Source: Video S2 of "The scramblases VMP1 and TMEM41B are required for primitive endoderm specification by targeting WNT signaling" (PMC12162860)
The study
The authors use CRISPR/Cas9 to mutate Vmp1 and Tmem41b, which encode two lipid scramblases of the endoplasmic reticulum, singly or together in mouse embryonic stem cells. They then test self-renewal, autophagosomes, lipid droplets and the ability to differentiate into different embryonic lineages.

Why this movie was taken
It is part of testing mesodermal differentiation, specifically towards cardiomyocytes. Embryoid bodies (EBs, aggregates of differentiating stem cells) were plated and filmed. This movie shows the double mutant (Vmp1 and Tmem41b both mutated, "DoubleKO"); the companion Video S1 shows wild-type EBs. Single panel, one field of view, apparently transmitted light; no fluorescent marker is described, and the pink to orange colour is not described as reporting anything. No clock, scale bar or labels are visible in the first and last frames; frame interval, total duration, days of culture and magnification are not given in the text available.

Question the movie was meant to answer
Is there contractile activity in the plated double-mutant culture, and if so, where and with what pattern over time?

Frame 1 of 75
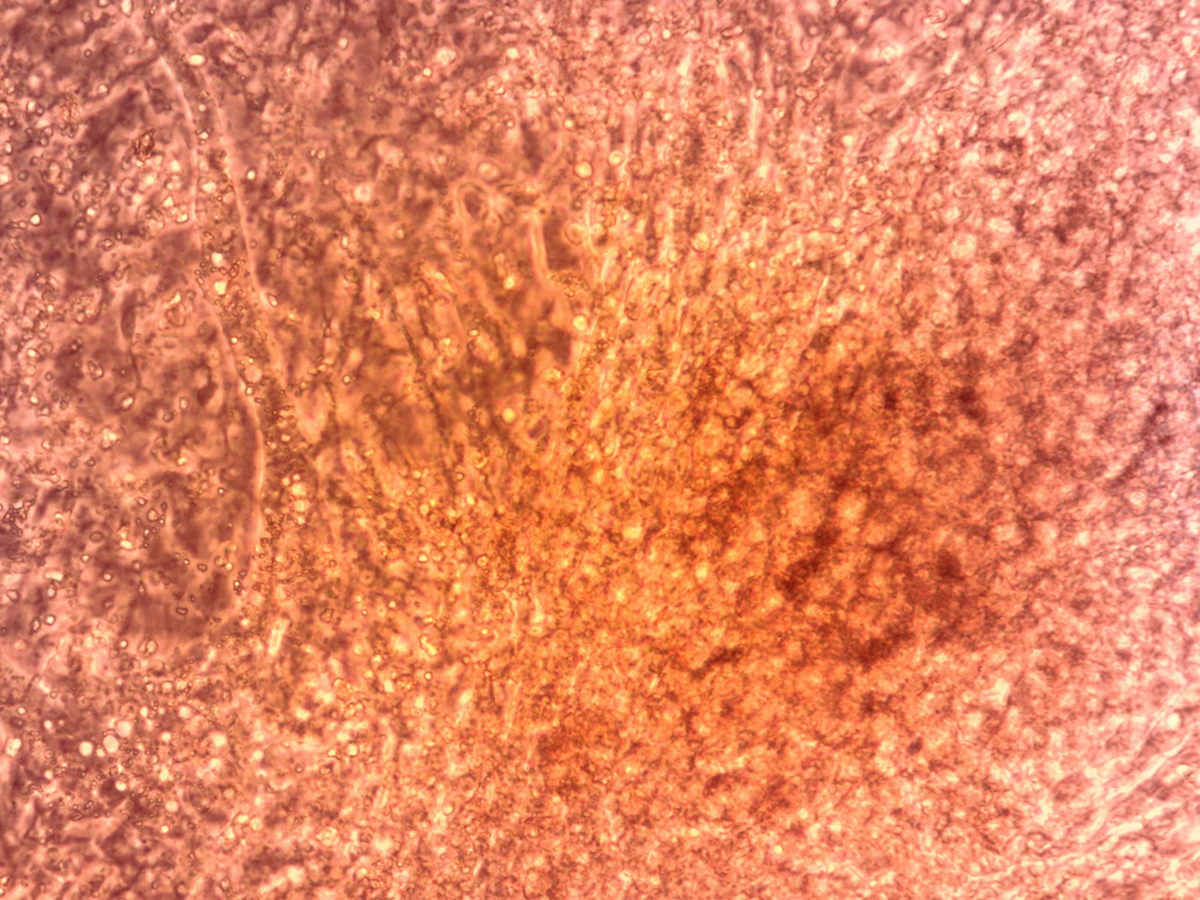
An embryoid body lacking both VMP1 and TMEM41B has attached and spread into a multilayered outgrowth. Its thick remnant is probably the dense region that transmits least light, while thinner tissue around it resolves into elongated, roughly aligned cells. Farther out, smooth refractile borders run beside a cleft strewn with rounded bodies, perhaps sheet edges or folds with shed or dying cells and debris. Some bright granules could be lipid droplets, but unlabelled light cannot identify them.

In wild-type cells, these two ER proteins move phospholipids between membrane leaflets, supporting autophagosome formation and normal lipid droplet handling. The movie asks whether cells without either can still make working heart muscle. In other embryoid bodies, mesoderm-derived cardiomyocytes form patches in which spontaneous depolarisation admits calcium, ryanodine receptors release more from the ER-derived sarcoplasmic reticulum, and sarcomeres shorten; SERCA then pumps calcium back and the cells relax. Gap junctions spread excitation, so a patch beats together, tugging passive neighbours.

For now the culture is dense and structurally varied, but elongated shape does not establish muscle identity, since fibroblast-like cells look similar. One still frame cannot reveal beating; the test is whether a local region shortens and recoils repeatedly while surrounding tissue stays put.

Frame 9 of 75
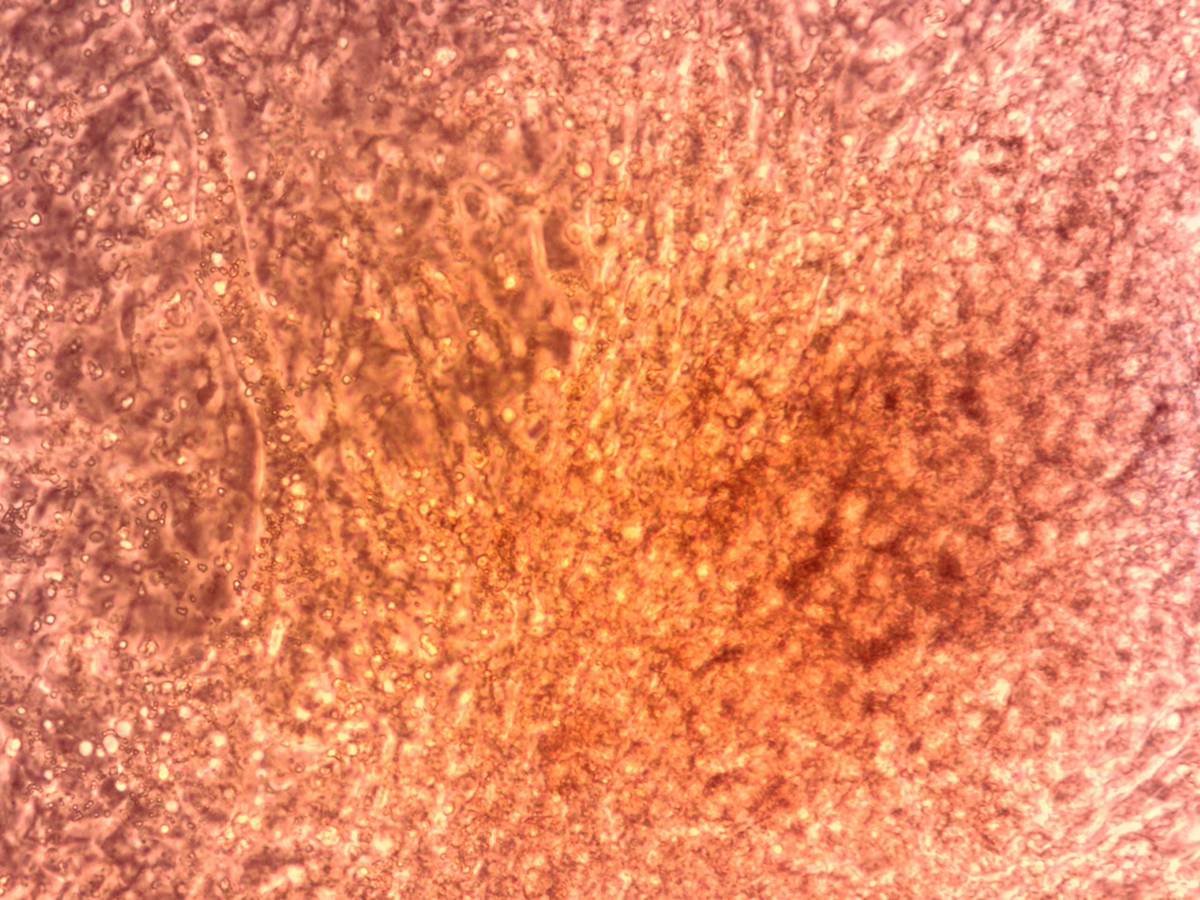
The dense core of the double-mutant outgrowth shortens at frame 9, after seven quiet frames. Its dark diagonal strand and the pale patches beside it slide away from the cleft by about 0.1% of the field width, and tissue on the core's cleft side is drawn in toward it. The flank beyond the core has not yet moved. The elongated cells farther out, the cleft borders and the rounded bodies hold still, so this is local traction and not a shift of the whole culture.

The flank may have been finishing an earlier contraction as the movie opened, because it sits slightly off its resting position at frame 1 and settles by frame 2. A core that pulls inward within one frame step after a long rest behaves like cardiomyocytes firing together: depolarisation admits calcium, the ER-derived store releases more, and sarcomeres shorten. Cell identity and calcium are inferred here. Recoil and a repeat would show whether this is a beat.

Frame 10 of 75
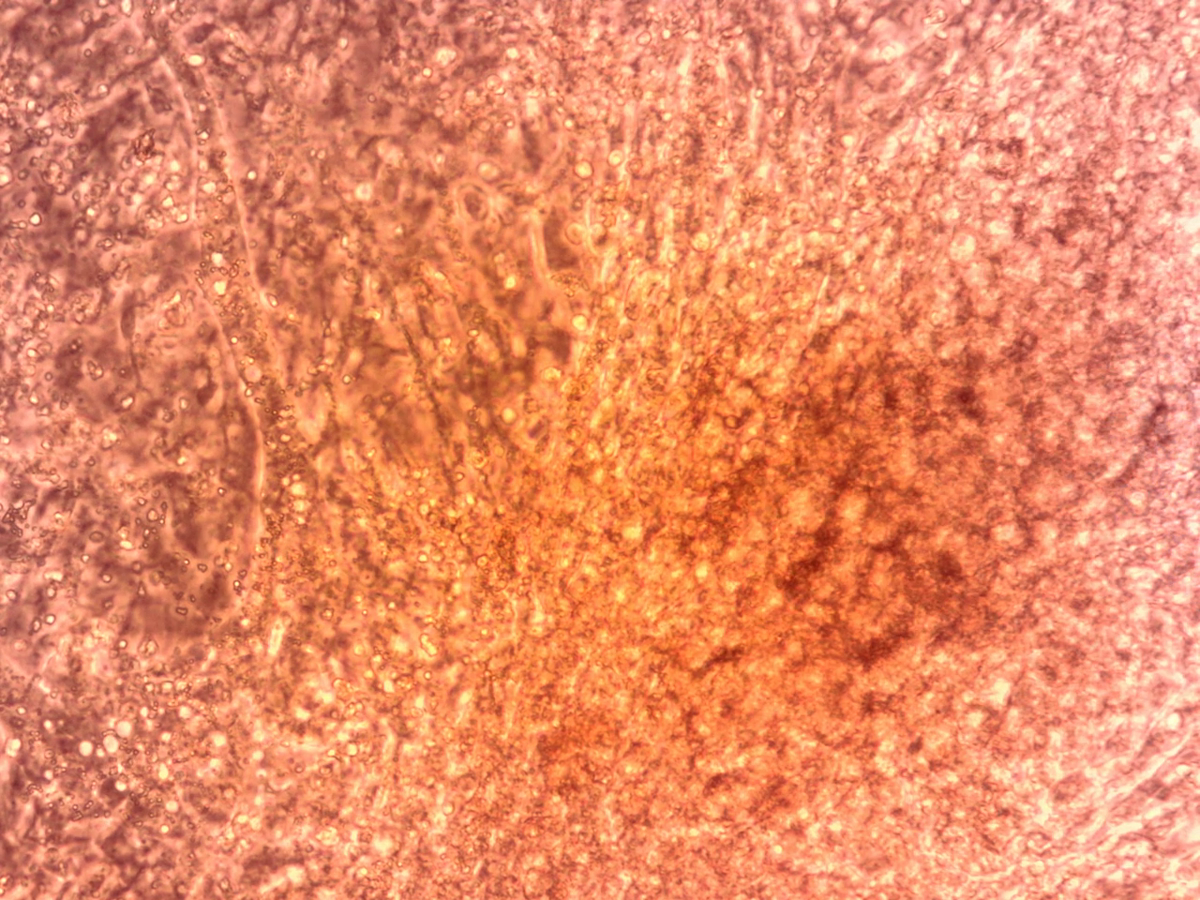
The contraction reaches the flank beyond the core in this step, one frame after the core began. The flank tissue is pulled toward the core by about 0.2% of the field width, while the core has already started to slip back toward rest. Landmarks on the two sides therefore move toward each other, as expected when shortening cells drag their surroundings in. The elongated cells and cleft border hold still, which rules out a general shift or refocus.

The order says something about the tissue. If the flank were passive and only towed by the core, it should move with the core and less far; instead it moves later and farther while the core is relaxing. It probably contains its own contractile cells, excited with a delay. In beating cardiomyocyte patches gap junctions pass depolarisation from cell to cell, so slow conduction between two groups is a reasonable guess, though no voltage or calcium is recorded.

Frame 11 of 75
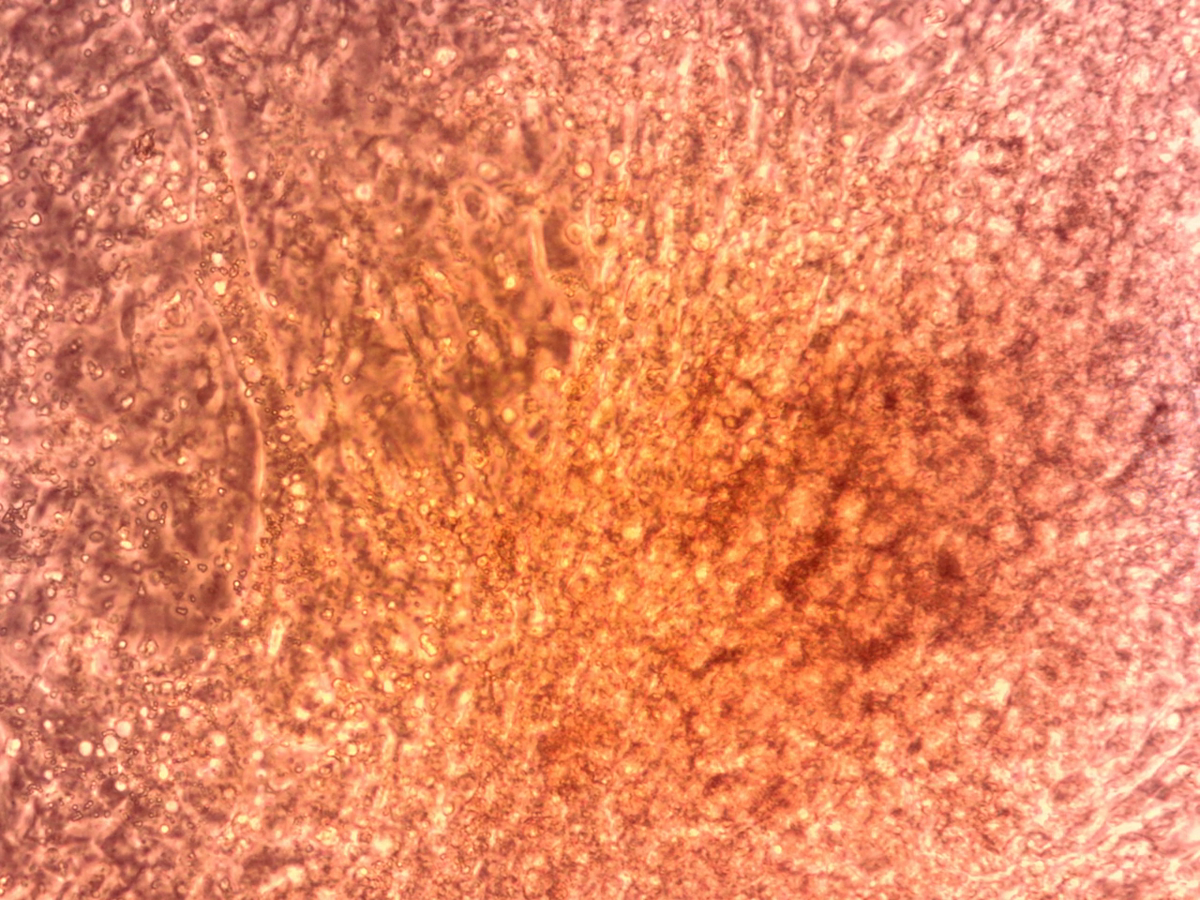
The patch relaxes in this step. The core slides back toward the cleft to its resting position, and the flank recoils away from the core, recovering most of its displacement with a small remainder still to go. The lower dark spot regains its tall, compact shape and the strands their resting outline. The elongated cells and cleft border never moved, so both the pull and the recoil belong to the core and its flank.

Shortening followed by recoil along the same path makes this a complete beat. In cardiomyocytes elsewhere, calcium is pumped back into the store by SERCA and out of the cell by sodium-calcium exchange, cross-bridges detach, and stretched neighbours and matrix pull the tissue back. The whole event, core and flank together, lasts about three frames. Some cells lacking both scramblases can therefore contract and relax; that they are heart muscle is likely but unproven until a rhythm appears.

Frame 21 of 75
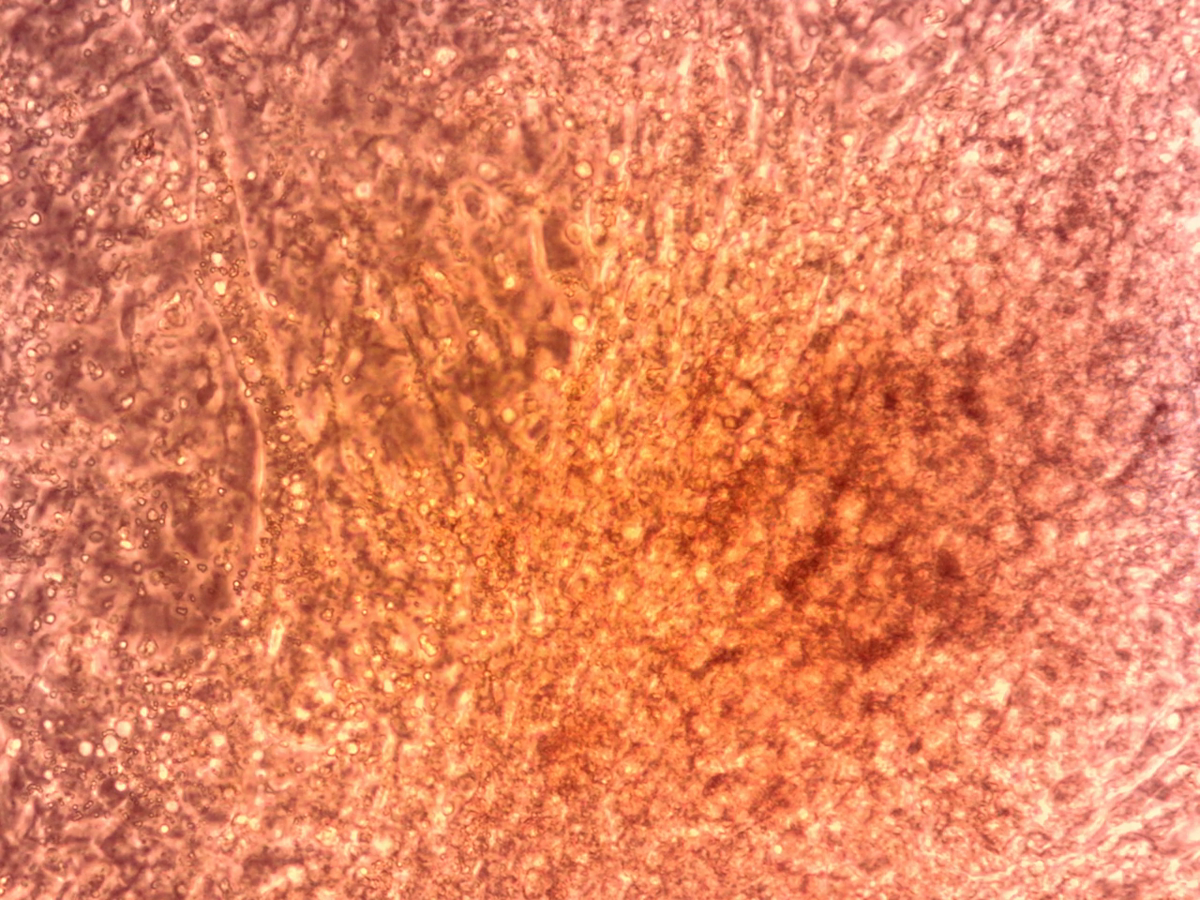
The double-mutant patch rests from frame 12 to 18 and then beats again. The core pulls away from the cleft at frame 19, the flank is drawn toward the core at frame 20 by about 0.2% of the field width, and by frame 21 both are almost back at rest. Place, direction, size and order repeat those of the first beat, ten frames earlier. The elongated cells and the cleft border stay still again.

Such close repetition is what a self-exciting group of coupled cardiomyocytes would do: the same cells reach threshold first, the same path carries the excitation onward, and recovery is complete before the next firing. It also argues against flicker or a coding fault, which should not keep an order and direction. The core leads the flank both times, so the pacemaking cells probably lie in or near the core, unless they lie outside the focal plane or field. One interval cannot yet show whether the rhythm is steady.

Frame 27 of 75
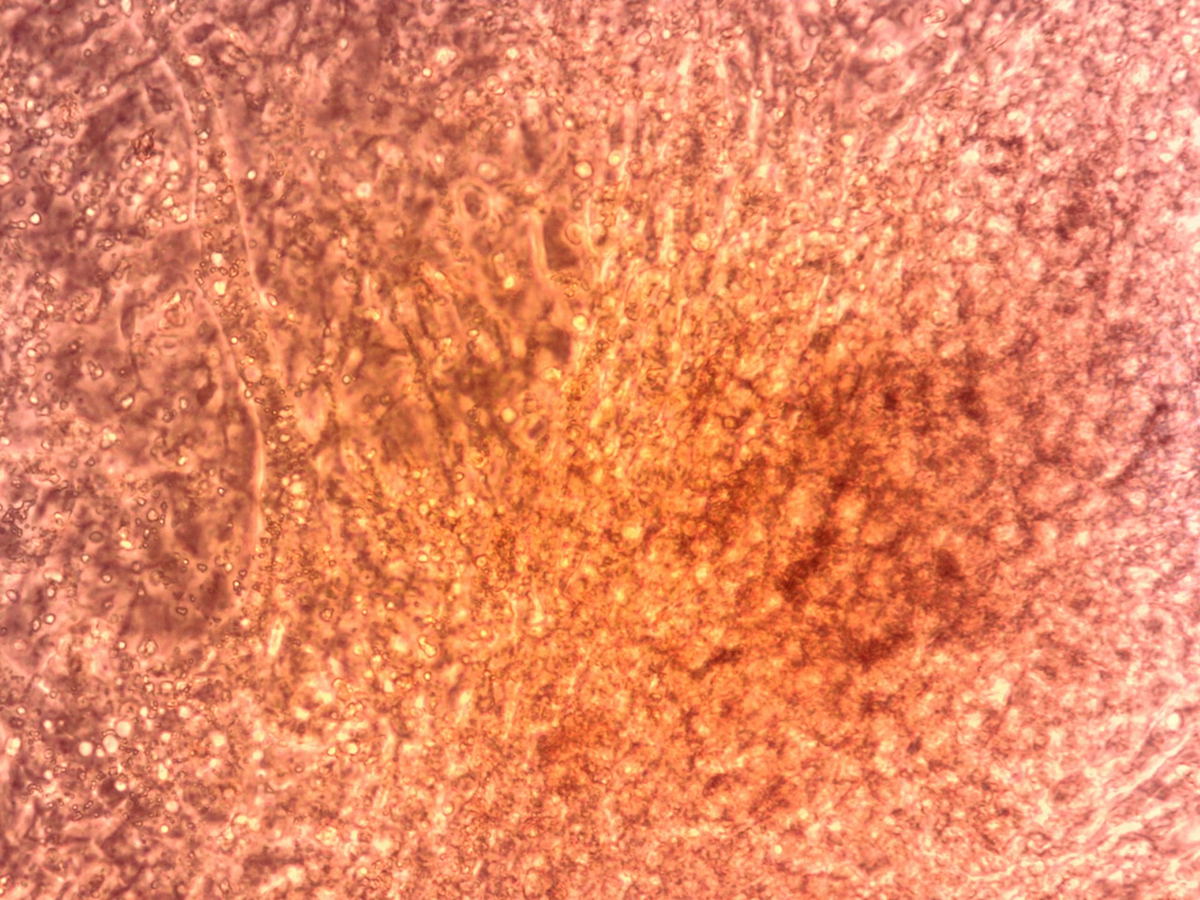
The double-mutant patch rests between beats through this interval. The flank loses the last trace of its displacement by frame 22; after that the dark strands, paired upper spots and lower spot of the core keep their positions, and so do the elongated cells, the cleft border and the rounded bodies beside it.

The pause fits diastole in a spontaneously beating patch: in cardiomyocytes calcium stays low, cross-bridges stay detached, and the pacemaking cells depolarise slowly toward their next threshold. The tissue returns to the same resting shape after each beat, so neither contraction has left lasting deformation. Only seven frames have passed since the core last pulled at frames 19 to 20, fewer than the ten that separated the first two beats, so this stillness says nothing against a regular rhythm.

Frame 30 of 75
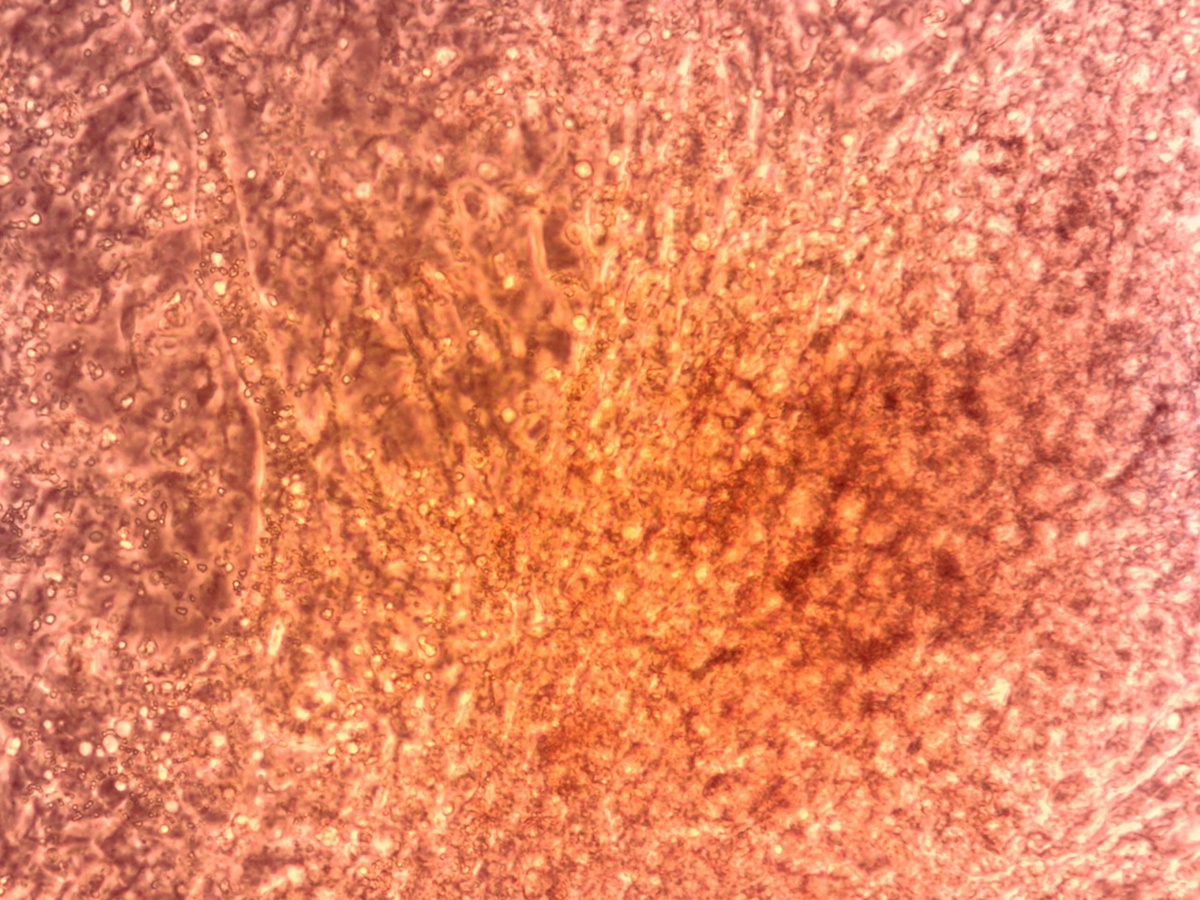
The double-mutant patch is still resting through these three frame steps. The core's dark strands and spots, the flank and the elongated cells between core and cleft keep their spacing, and the loose rounded bodies by the cleft are not jostled.

The core last began to pull at frame 19, so this pause has already lasted eleven frames, slightly longer than the ten between the first two beats. Small differences in cycle length are normal for spontaneously active cardiomyocytes, in which threshold is reached by slow depolarisation and not by an outside clock. A delayed beat and a missed beat look the same at this stage.

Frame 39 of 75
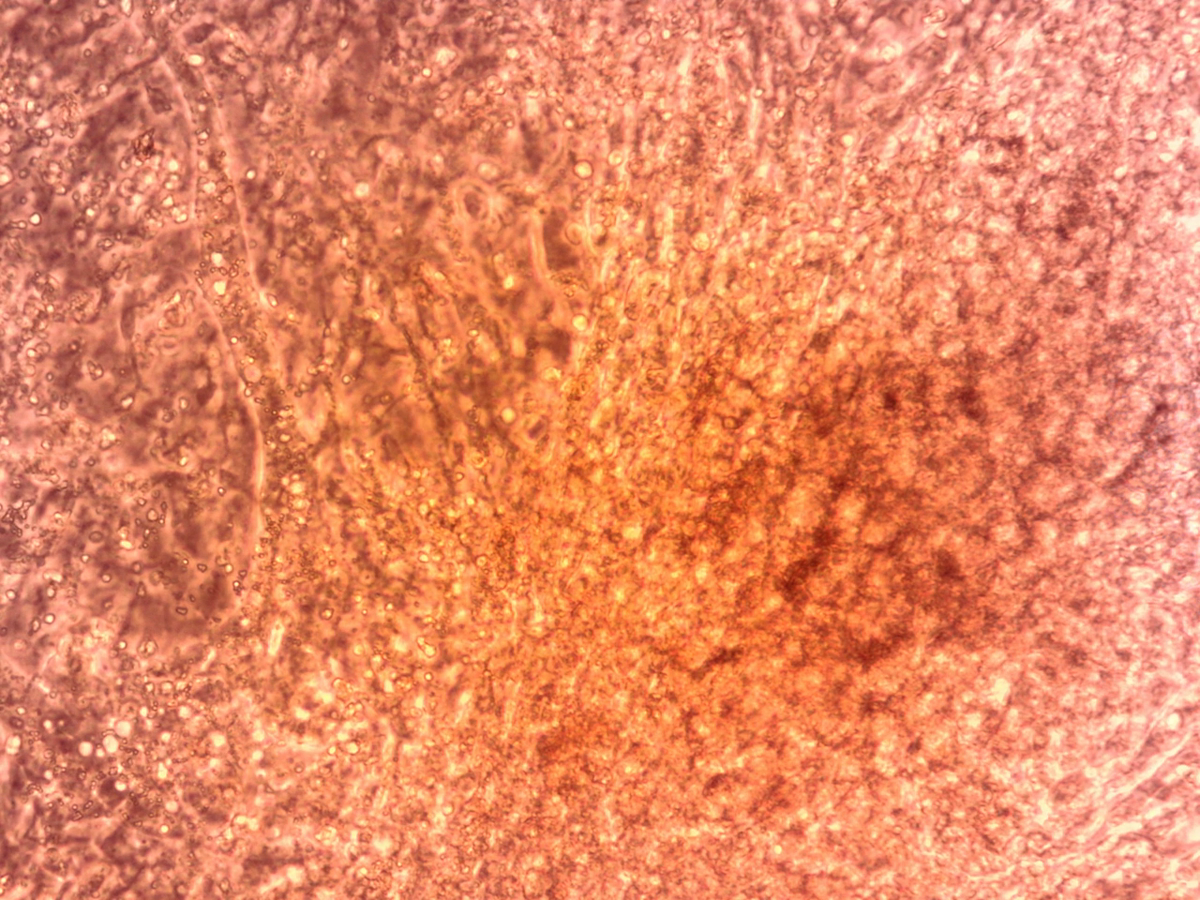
The double-mutant patch beats a third time at frame 32, thirteen frames after the second beat began. This time core and flank are both displaced in the same frame: the core slides away from the cleft and the flank is pulled toward the core, each by about 0.2% of the field width. The core is nearly back at frame 33 while the flank is only half recovered, and both rest again from frame 34 to 39. The core still runs ahead; the beat has probably just fallen differently between exposures.

Force fades with distance, as it should in tissue pulled by a local motor: cells just beside the core shift slightly, and the elongated cells near the cleft and the cleft border hardly at all. Gaps of ten and thirteen frames make a repeating but not perfectly even rhythm. Purified mouse stem-cell cardiomyocytes in another study beat about 43 times a minute [PMC4575154], but this movie has no clock, so its rate cannot be compared.

